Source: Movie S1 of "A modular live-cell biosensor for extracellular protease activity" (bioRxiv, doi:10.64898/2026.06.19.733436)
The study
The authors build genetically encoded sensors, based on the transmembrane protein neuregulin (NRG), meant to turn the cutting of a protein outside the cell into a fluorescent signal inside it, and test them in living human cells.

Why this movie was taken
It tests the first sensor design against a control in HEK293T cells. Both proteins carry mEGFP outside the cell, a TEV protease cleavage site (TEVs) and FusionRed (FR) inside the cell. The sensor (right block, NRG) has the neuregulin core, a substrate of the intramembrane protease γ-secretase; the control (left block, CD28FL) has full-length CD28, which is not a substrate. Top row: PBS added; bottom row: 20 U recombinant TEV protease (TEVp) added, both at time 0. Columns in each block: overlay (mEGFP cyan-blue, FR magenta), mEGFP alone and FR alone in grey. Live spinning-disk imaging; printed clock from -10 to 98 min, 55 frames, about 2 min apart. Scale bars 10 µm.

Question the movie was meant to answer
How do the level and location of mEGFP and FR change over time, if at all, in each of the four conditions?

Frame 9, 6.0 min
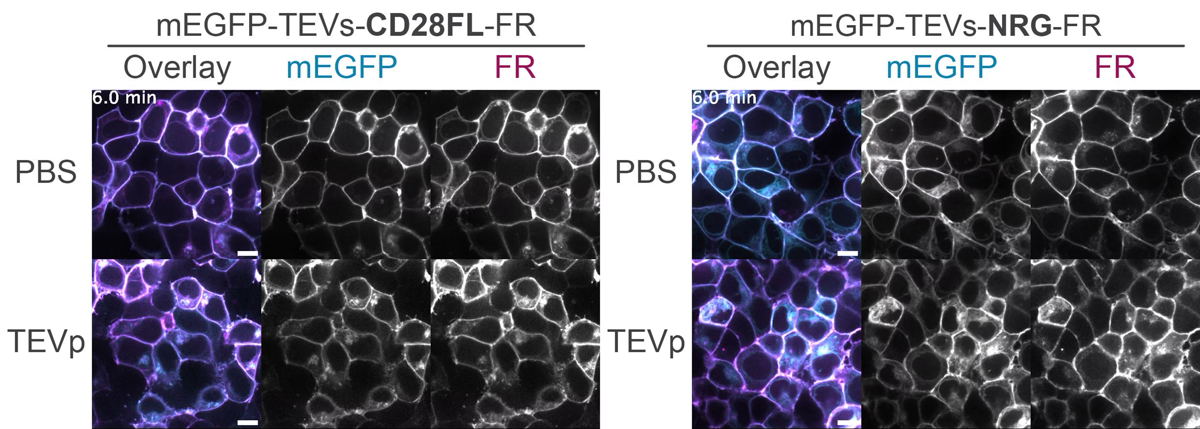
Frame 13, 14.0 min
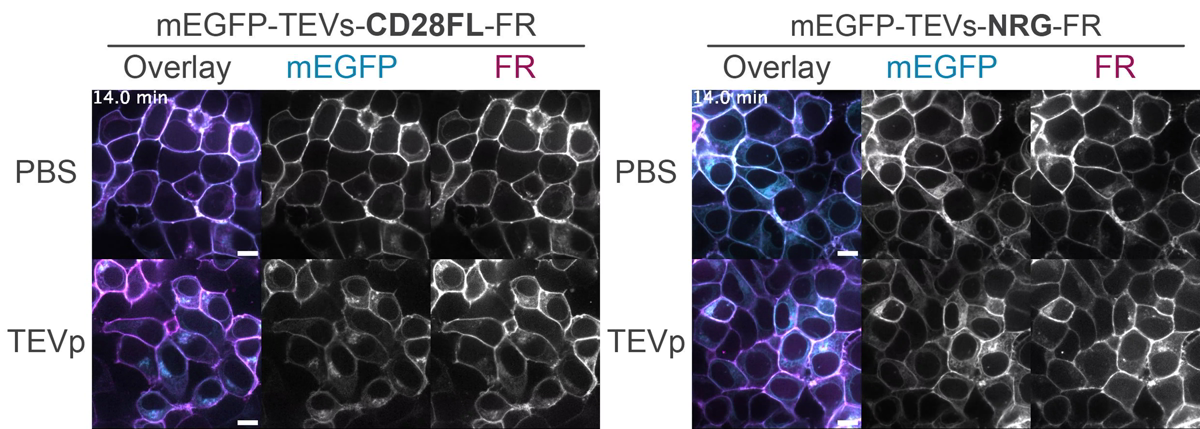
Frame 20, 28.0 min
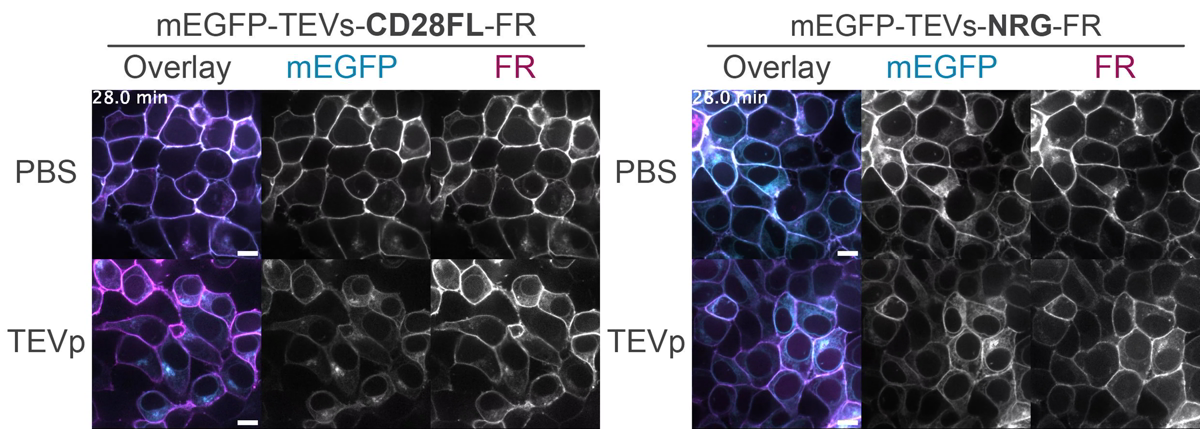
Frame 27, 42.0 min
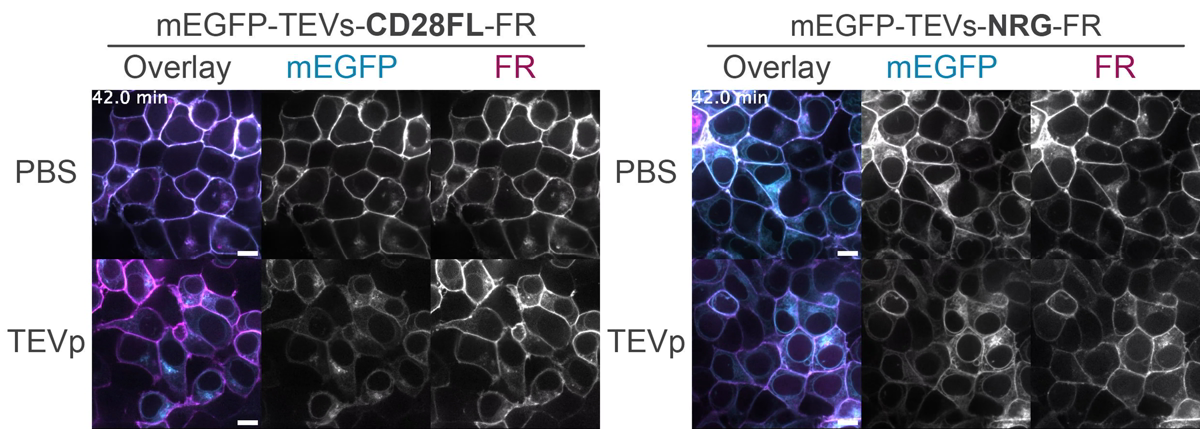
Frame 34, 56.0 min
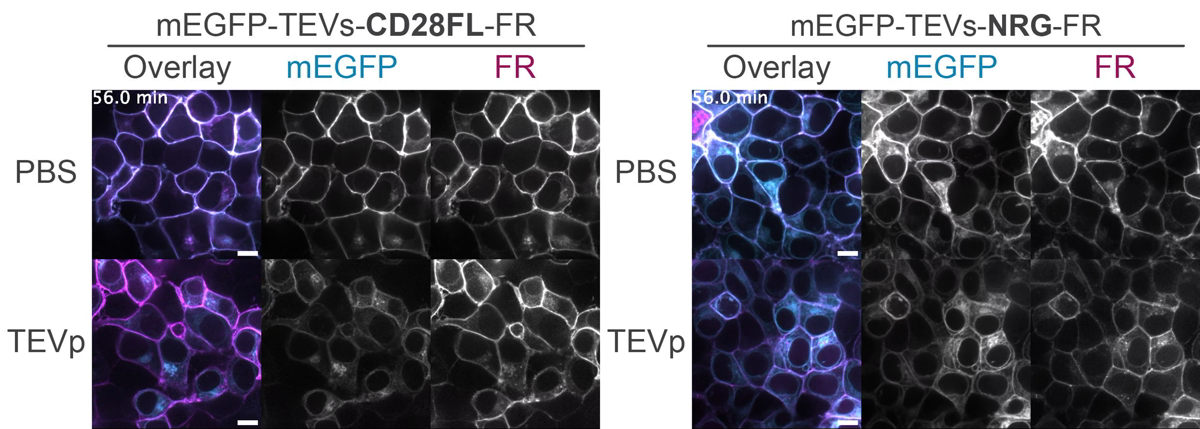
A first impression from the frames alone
NRG borders turn FR-rich and then swing back toward a two-tag balance, as if a cut stub accumulates transiently. Seen: NRG borders lean strongly to FR around 6-22 min, but by the last third the weak remaining borders again look mixed mEGFP/FR. CD28 borders become FR-rich and stay so. Inference: TEVp makes stubs faster than γ-secretase removes them at first. The stubs then drain away, leaving mainly sensor that still has its ectodomain, so the 40-45% FR plateau may be partly uncut or newly delivered protein rather than γ-secretase-resistant stub. The earlier notes tracked each tag separately and did not discuss this ratio reversal. If real, the border ratio is a non-monotonic readout and a low-tech way to separate the two cutting steps. mEGFP-rich ER near the border could produce part of the effect.

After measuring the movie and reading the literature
Sensor borders' two-tag ratio dips slightly, then rises
In both of the 2 fields of the first neuregulin sensor that we could measure, protease made the green-to-red ratio at cell borders dip about 8% and then rise past its start, because red kept leaving after green loss had nearly stopped; why it rises was not tested.

The decisive tests are missing: γ-secretase inhibition of Biosensor 1.0 itself, surface labelling of mEGFP, and raw data. What follows separates what is seen from what is inferred.

The sensor is cut twice: TEV protease removes outer mEGFP, then γ-secretase frees FusionRed (FR). If the second cut lags, borders should briefly hold FR without mEGFP.

Seen. In 2 of 2 Biosensor 1.0 fields, the border mEGFP/FR ratio dips to 0.92 of start at 6-22 min and later rises, to 1.21 (Movie S1) and 1.13 (Movie S2); the rise appears in 20 of 22 and 20 of 23 image tiles. It survives on ER-poor borders and at matched FR brightness. mEGFP does not return: its loss nearly stops while FR keeps falling. CD28 ends at 0.30 of start with no tile rising, and eNRGies with DAPT or Compound E end near 0.22.

Weak points. The dip is 8%, not strong, and only 2-3% with another mask. On ER-poor S1 borders it is over by about 22 min. Some of it coincides with the rounding at addition. PBS fields drift from +7% to -16% between movies, so the dip and the overshoot are close to drift; the late rise in S1 exceeds its own PBS control (1.33 against 1.04). eNRGies at 5 and 10 U show no early dip, so I claim nothing beyond Biosensor 1.0 at 20 U.

Inferred. A small, short-lived stub drains and leaves mainly protein still carrying mEGFP. A short native linker would limit TEVp, as the paper finds for a 10-residue GS linker, and fits its mEGFP plateau of 0.53 against 0.35 for CD28. Leftover old sensor cannot exceed its starting ratio, so the overshoot needs new sensor with immature FR, internal membrane beside the border (ER-like G/F 1.2-1.4), or drift. I cannot separate these.

Novelty. Fig. 1d already plots both tags; by eye the ratio is 0.86 at 10 min and 1.05 at 98 min in means of five samples. This supports the movie and means that the effect is latent in the paper. Fig. 2g compares the two half-lives for eNRGies and concludes that γ-secretase is fast. N-CISSOR used an outside/inside ratio on neuregulin and reported a decrease. What is left is a modest design point: late membrane FR in Biosensor 1.0 may not be stub.

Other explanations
1. ER or other internal membrane beside borders gives the late mEGFP. For: ER-like G/F 1.2-1.4, above borders. Against: rebound survives flank subtraction and on ER-poor borders; CD28 borders reach 0.3. Whole cause 0.2; part of the overshoot likely.
2. Newly delivered sensor with immature FR raises the late ratio. For: paper notes slow FR maturation and resynthesis. Against: recovery of membrane mEGFP takes 252 min half-life after washout, TEVp is still present, and border mEGFP does not rise. Contributor 0.4; untested.
3. Bleaching, drift or display scaling. For: PBS ratios drift from +7% to -16% between movies. Against: late/early 1.33 and 1.23 and FR-matched rise. Whole cause of the rise 0.1; could account for much of the overshoot beyond 1.
4. Addition disturbance causes the early dip. For: sharp drop at 0 min, also brief in No-site; FR bump in the paper's TEVp means. Against: dip continues at 6-22 min in both fields; No-site is 1.00-1.02 then; the paper's five-sample means dip too. 0.25.
5. Endocytosis of intact sensor: would lower both tags together and give no dip. Minor, 0.1.

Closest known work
Nearest opened: PMC4929465, N-CISSOR (keyword passages). Same: neuregulin with one tag outside and one inside, ratio imaged in HEK293T after induced shedding. Differs: mCherry/GFP decrease reported over 1 h, ADAM shedding; no dip-and-rise in the passages read. Left as new: only the late rise of the outside/inside ratio in Biosensor 1.0, itself derivable from the source's Fig. 1d.
PMC12322884 (passages opened): FusionRed chromophore; no usable maturation time.
Not opened, search abstracts only: PMC8105332 (γ-secretase inhibition accumulates an ectodomain-less ACE2 fragment); PMC4725204 TimerQuant (tandem tags of unequal maturation report protein age).

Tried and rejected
Combined-channel skeleton with top-hat: rise present, dip only 2-3%; it also picked nuclear envelope and ER, so FR-only ridges were used. Regression slope of mEGFP on FR (0.76, 0.56, 0.84) also falls and rises but mixes cell differences. First profile run failed. Late NLS-sensor ratios rejected because FR ridges leave the borders. Method check: synthetic vertical and diagonal lines returned 35 of 40 and 25 of 50, and CD28 gave the expected large fall. No two-step rate fit was made on display data.

